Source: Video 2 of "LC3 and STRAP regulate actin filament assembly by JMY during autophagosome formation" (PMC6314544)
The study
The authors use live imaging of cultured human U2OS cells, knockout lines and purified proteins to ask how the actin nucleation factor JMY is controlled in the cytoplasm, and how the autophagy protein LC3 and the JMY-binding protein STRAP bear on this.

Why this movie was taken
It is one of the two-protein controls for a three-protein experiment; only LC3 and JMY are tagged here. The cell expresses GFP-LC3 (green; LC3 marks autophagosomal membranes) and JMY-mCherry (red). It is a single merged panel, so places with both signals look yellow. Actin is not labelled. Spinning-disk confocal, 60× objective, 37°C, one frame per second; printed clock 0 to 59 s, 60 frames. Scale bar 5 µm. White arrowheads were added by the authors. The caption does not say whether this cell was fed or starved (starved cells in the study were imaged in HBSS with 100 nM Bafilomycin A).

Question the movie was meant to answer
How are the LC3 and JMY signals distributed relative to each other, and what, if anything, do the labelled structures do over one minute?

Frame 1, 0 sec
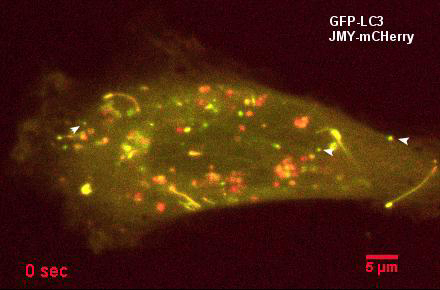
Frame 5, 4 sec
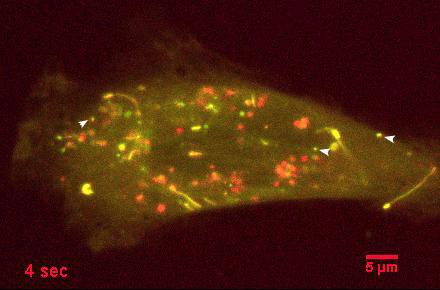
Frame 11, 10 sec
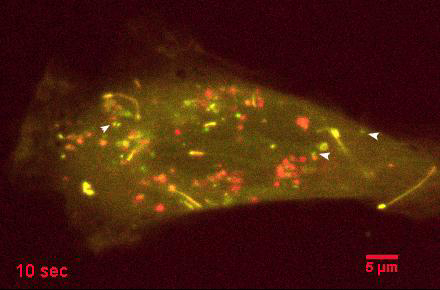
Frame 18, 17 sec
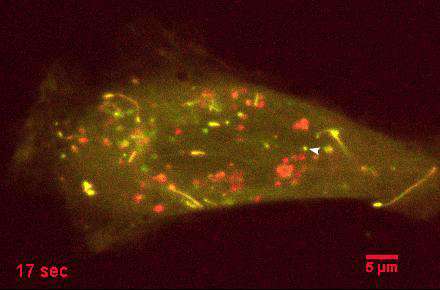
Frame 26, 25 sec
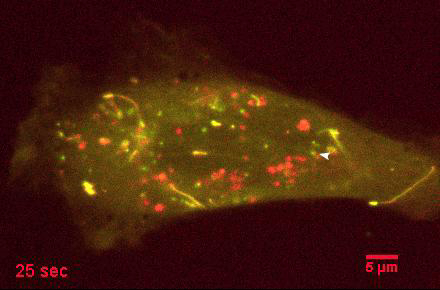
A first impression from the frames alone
LC3 builds up at the advancing tip of the arch while the stalk stays JMY-rich and the other end stays fixed. Seen: the lower tip starts as a faint spot. By about 30 s it is a distinct LC3-rich bead, and by 43 s it is one of the brightest LC3 objects in the cell. It then elongates to lie along the nuclear margin. Over the same time many JMY-dominant bodies lose LC3, so the gain runs against any general GFP fading. The stalk keeps a more JMY-weighted colour and the upper end barely moves. The tip slows as it reaches the nuclear outline. Inference: LC3 membrane may be growing or collecting at the front of a JMY-bearing filament bundle or tubule, with the nucleus as an obstacle. Small LC3 puncta docking onto the tip, or the tip rising into focus, would also fit.

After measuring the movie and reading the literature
LC3 builds up at one growing thread's tip
In one starved human cell, a single curved thread carrying the autophagy protein LC3 and the actin regulator JMY nearly doubled in length in a minute while its advancing end more than doubled its LC3 signal; what drives this, and whether the thread is membrane, was not tested.

This rests on one thread in one cell. No z-stack, actin label, membrane dye or bleach mark exists for it, so cause and membrane identity are untested.

The source paper says in one sentence that LC3 and JMY sometimes share membrane tubules, citing this video. One such thread, an arch at the broad end of the cell, lengthens from 5.6 to about 10.8 µm in a minute at 0.07-0.09 µm/s while its upper end moves 0.6 µm. The advancing end starts as the 50th of 114 LC3 maxima and is the brightest by frame 43. Its LC3, corrected locally, rises 2.9-fold and then slips to 2.5-fold. Cytosolic GFP falls by about 30%, so bleaching cannot explain it. Among 37 long-tracked spots the tip ranks third.

The sharper test uses frames before saturation and before full contact with the juxtanuclear cluster. LC3 already gains 1.8-fold and JMY 1.4-fold, moving the ratio from 0.83 to 1.05. Refocusing should scale both alike, as seen at the right-edge bead, where both fall to 0.44-0.45. The fixed end does not drain, and stalk brightness per length is not halved, so material is added somewhere.

Several results go against the finding as worded. JMY rises too. Path growth does not slow at the nucleus; the stalk bends and tip displacement falls only at the end. LC3 declines after its peak. About 20 of 29 tip pixels are near saturation at the peak, and points 6 px to either side also rise late. A faint patch meets the tip at about frames 30-34 and beads lie beside it from frame 45, so docking or overlap may supply much of the later gain. Only 1 of 6 tracked ends or bodies clearly gains LC3, and 0 of 5 other movies, viewed but not tracked, shows a comparable arch.

I favour a real extending thread whose front gathers LC3-bearing material (about 0.5), over docking alone (0.25), focus (0.12) or an overexpression rod or actin structure (0.12). The last is kept open because Fig. S5 shows JMY rods lacking Lamp1 and Fig. S3 shows JMY at the end of Lifeact strands.

Fig. S2 A appears to show this cell, starved, with the arch unmarked and only puncta measured. Elongated autophagosomes with JMY (PMC4532831), WHAMM-driven autolysosome tubules (PMC6697732) and extending LC3 tubules in infection (PMC5632962) are known. What is left as new is a single polarised example with LC3 ahead of JMY at its advancing end: a new case of a known kind.

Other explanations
1. Separate LC3 vesicles dock on or overlie the thread end (about 0.25; may act together with the best reading). For: patch at frames 30-34, beads from 45, crowded cluster, flanking rise. Against: the bead stays at the thread's end for some 50 frames, no single jump, and 1.8x is reached by frames 25-28.
2. Tip comes into focus (about 0.12). For: single plane, JMY rises too. Useful comparison: the right-edge bead changes equally in both channels (LC3 0.44, JMY 0.45), as defocus would; the arch tip does not (1.8 against 1.4 in unsaturated frames). Cell-wide LC3 fine contrast is stable. Chroma compression weakens, but does not remove, the ratio argument.
3. JMY-overexpression rod or actin-based structure, including a comet tail, with an LC3 vesicle at its end (about 0.12). For: Fig. S5 D shows JMY-GFP rods without Lamp1 in fed cells, S5 B shows JMY threads, S3 B shows JMY at the end of long Lifeact strands. Against a plain comet tail: 0.07-0.09 µm/s versus 0.35 in the paper, and a persistent bright LC3/JMY body at the far end. Actin is unlabelled, so not excluded.
4. Bleaching or display artefact (below 0.02): wrong sign; no frozen frames.

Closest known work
PMC6314544 (opened; source, nearest): LC3/JMY membrane tubules noted in this very video and LC3/JMY gathering near the nucleus (Fig. S4 D). Left as new: one thread's time course, with one end fixed and LC3 rising at the other.
PMC4532831 (opened by keyword): JMY expression gives elongated autophagosomes and filamentous LC3/actin structures; passages read have no growing-tip time course.
PMC6697732 (opened by keyword): WHAMM and branched actin start autolysosome tubules; a relative of JMY, LAMP1-marked, no LC3 tip gain in passages read.
PMC5632962 (opened by keyword): live LC3 tubules extend, branch and contact other compartments, kinesin-1 dependent; infection setting, no JMY, no tip gain in passages read.
PMC4585463 (search hit, not opened): autolysosomal tubulation.

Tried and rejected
Rejected: bleaching as cause (opposite sign); frozen frames; cell-wide focus change; transfer of LC3 from the fixed end (head 1.13x); stretching of a fixed amount of stalk; one big docking event (no jump); slowing of path growth at the nucleus; saturation as the source of the ratio change (already present in unsaturated frames). Rejected as too wide: tip build-up as a property of such threads (1 of 6).
Unresolved: site of addition, since a transient stalk bead at frames 26-36 did not reach the tip and no lasting landmark exists; flanking points rise late, so the peak gain may include neighbours. Cannot be run here: z-stack, actin or membrane label, bleach marks, CK666 on this thread.

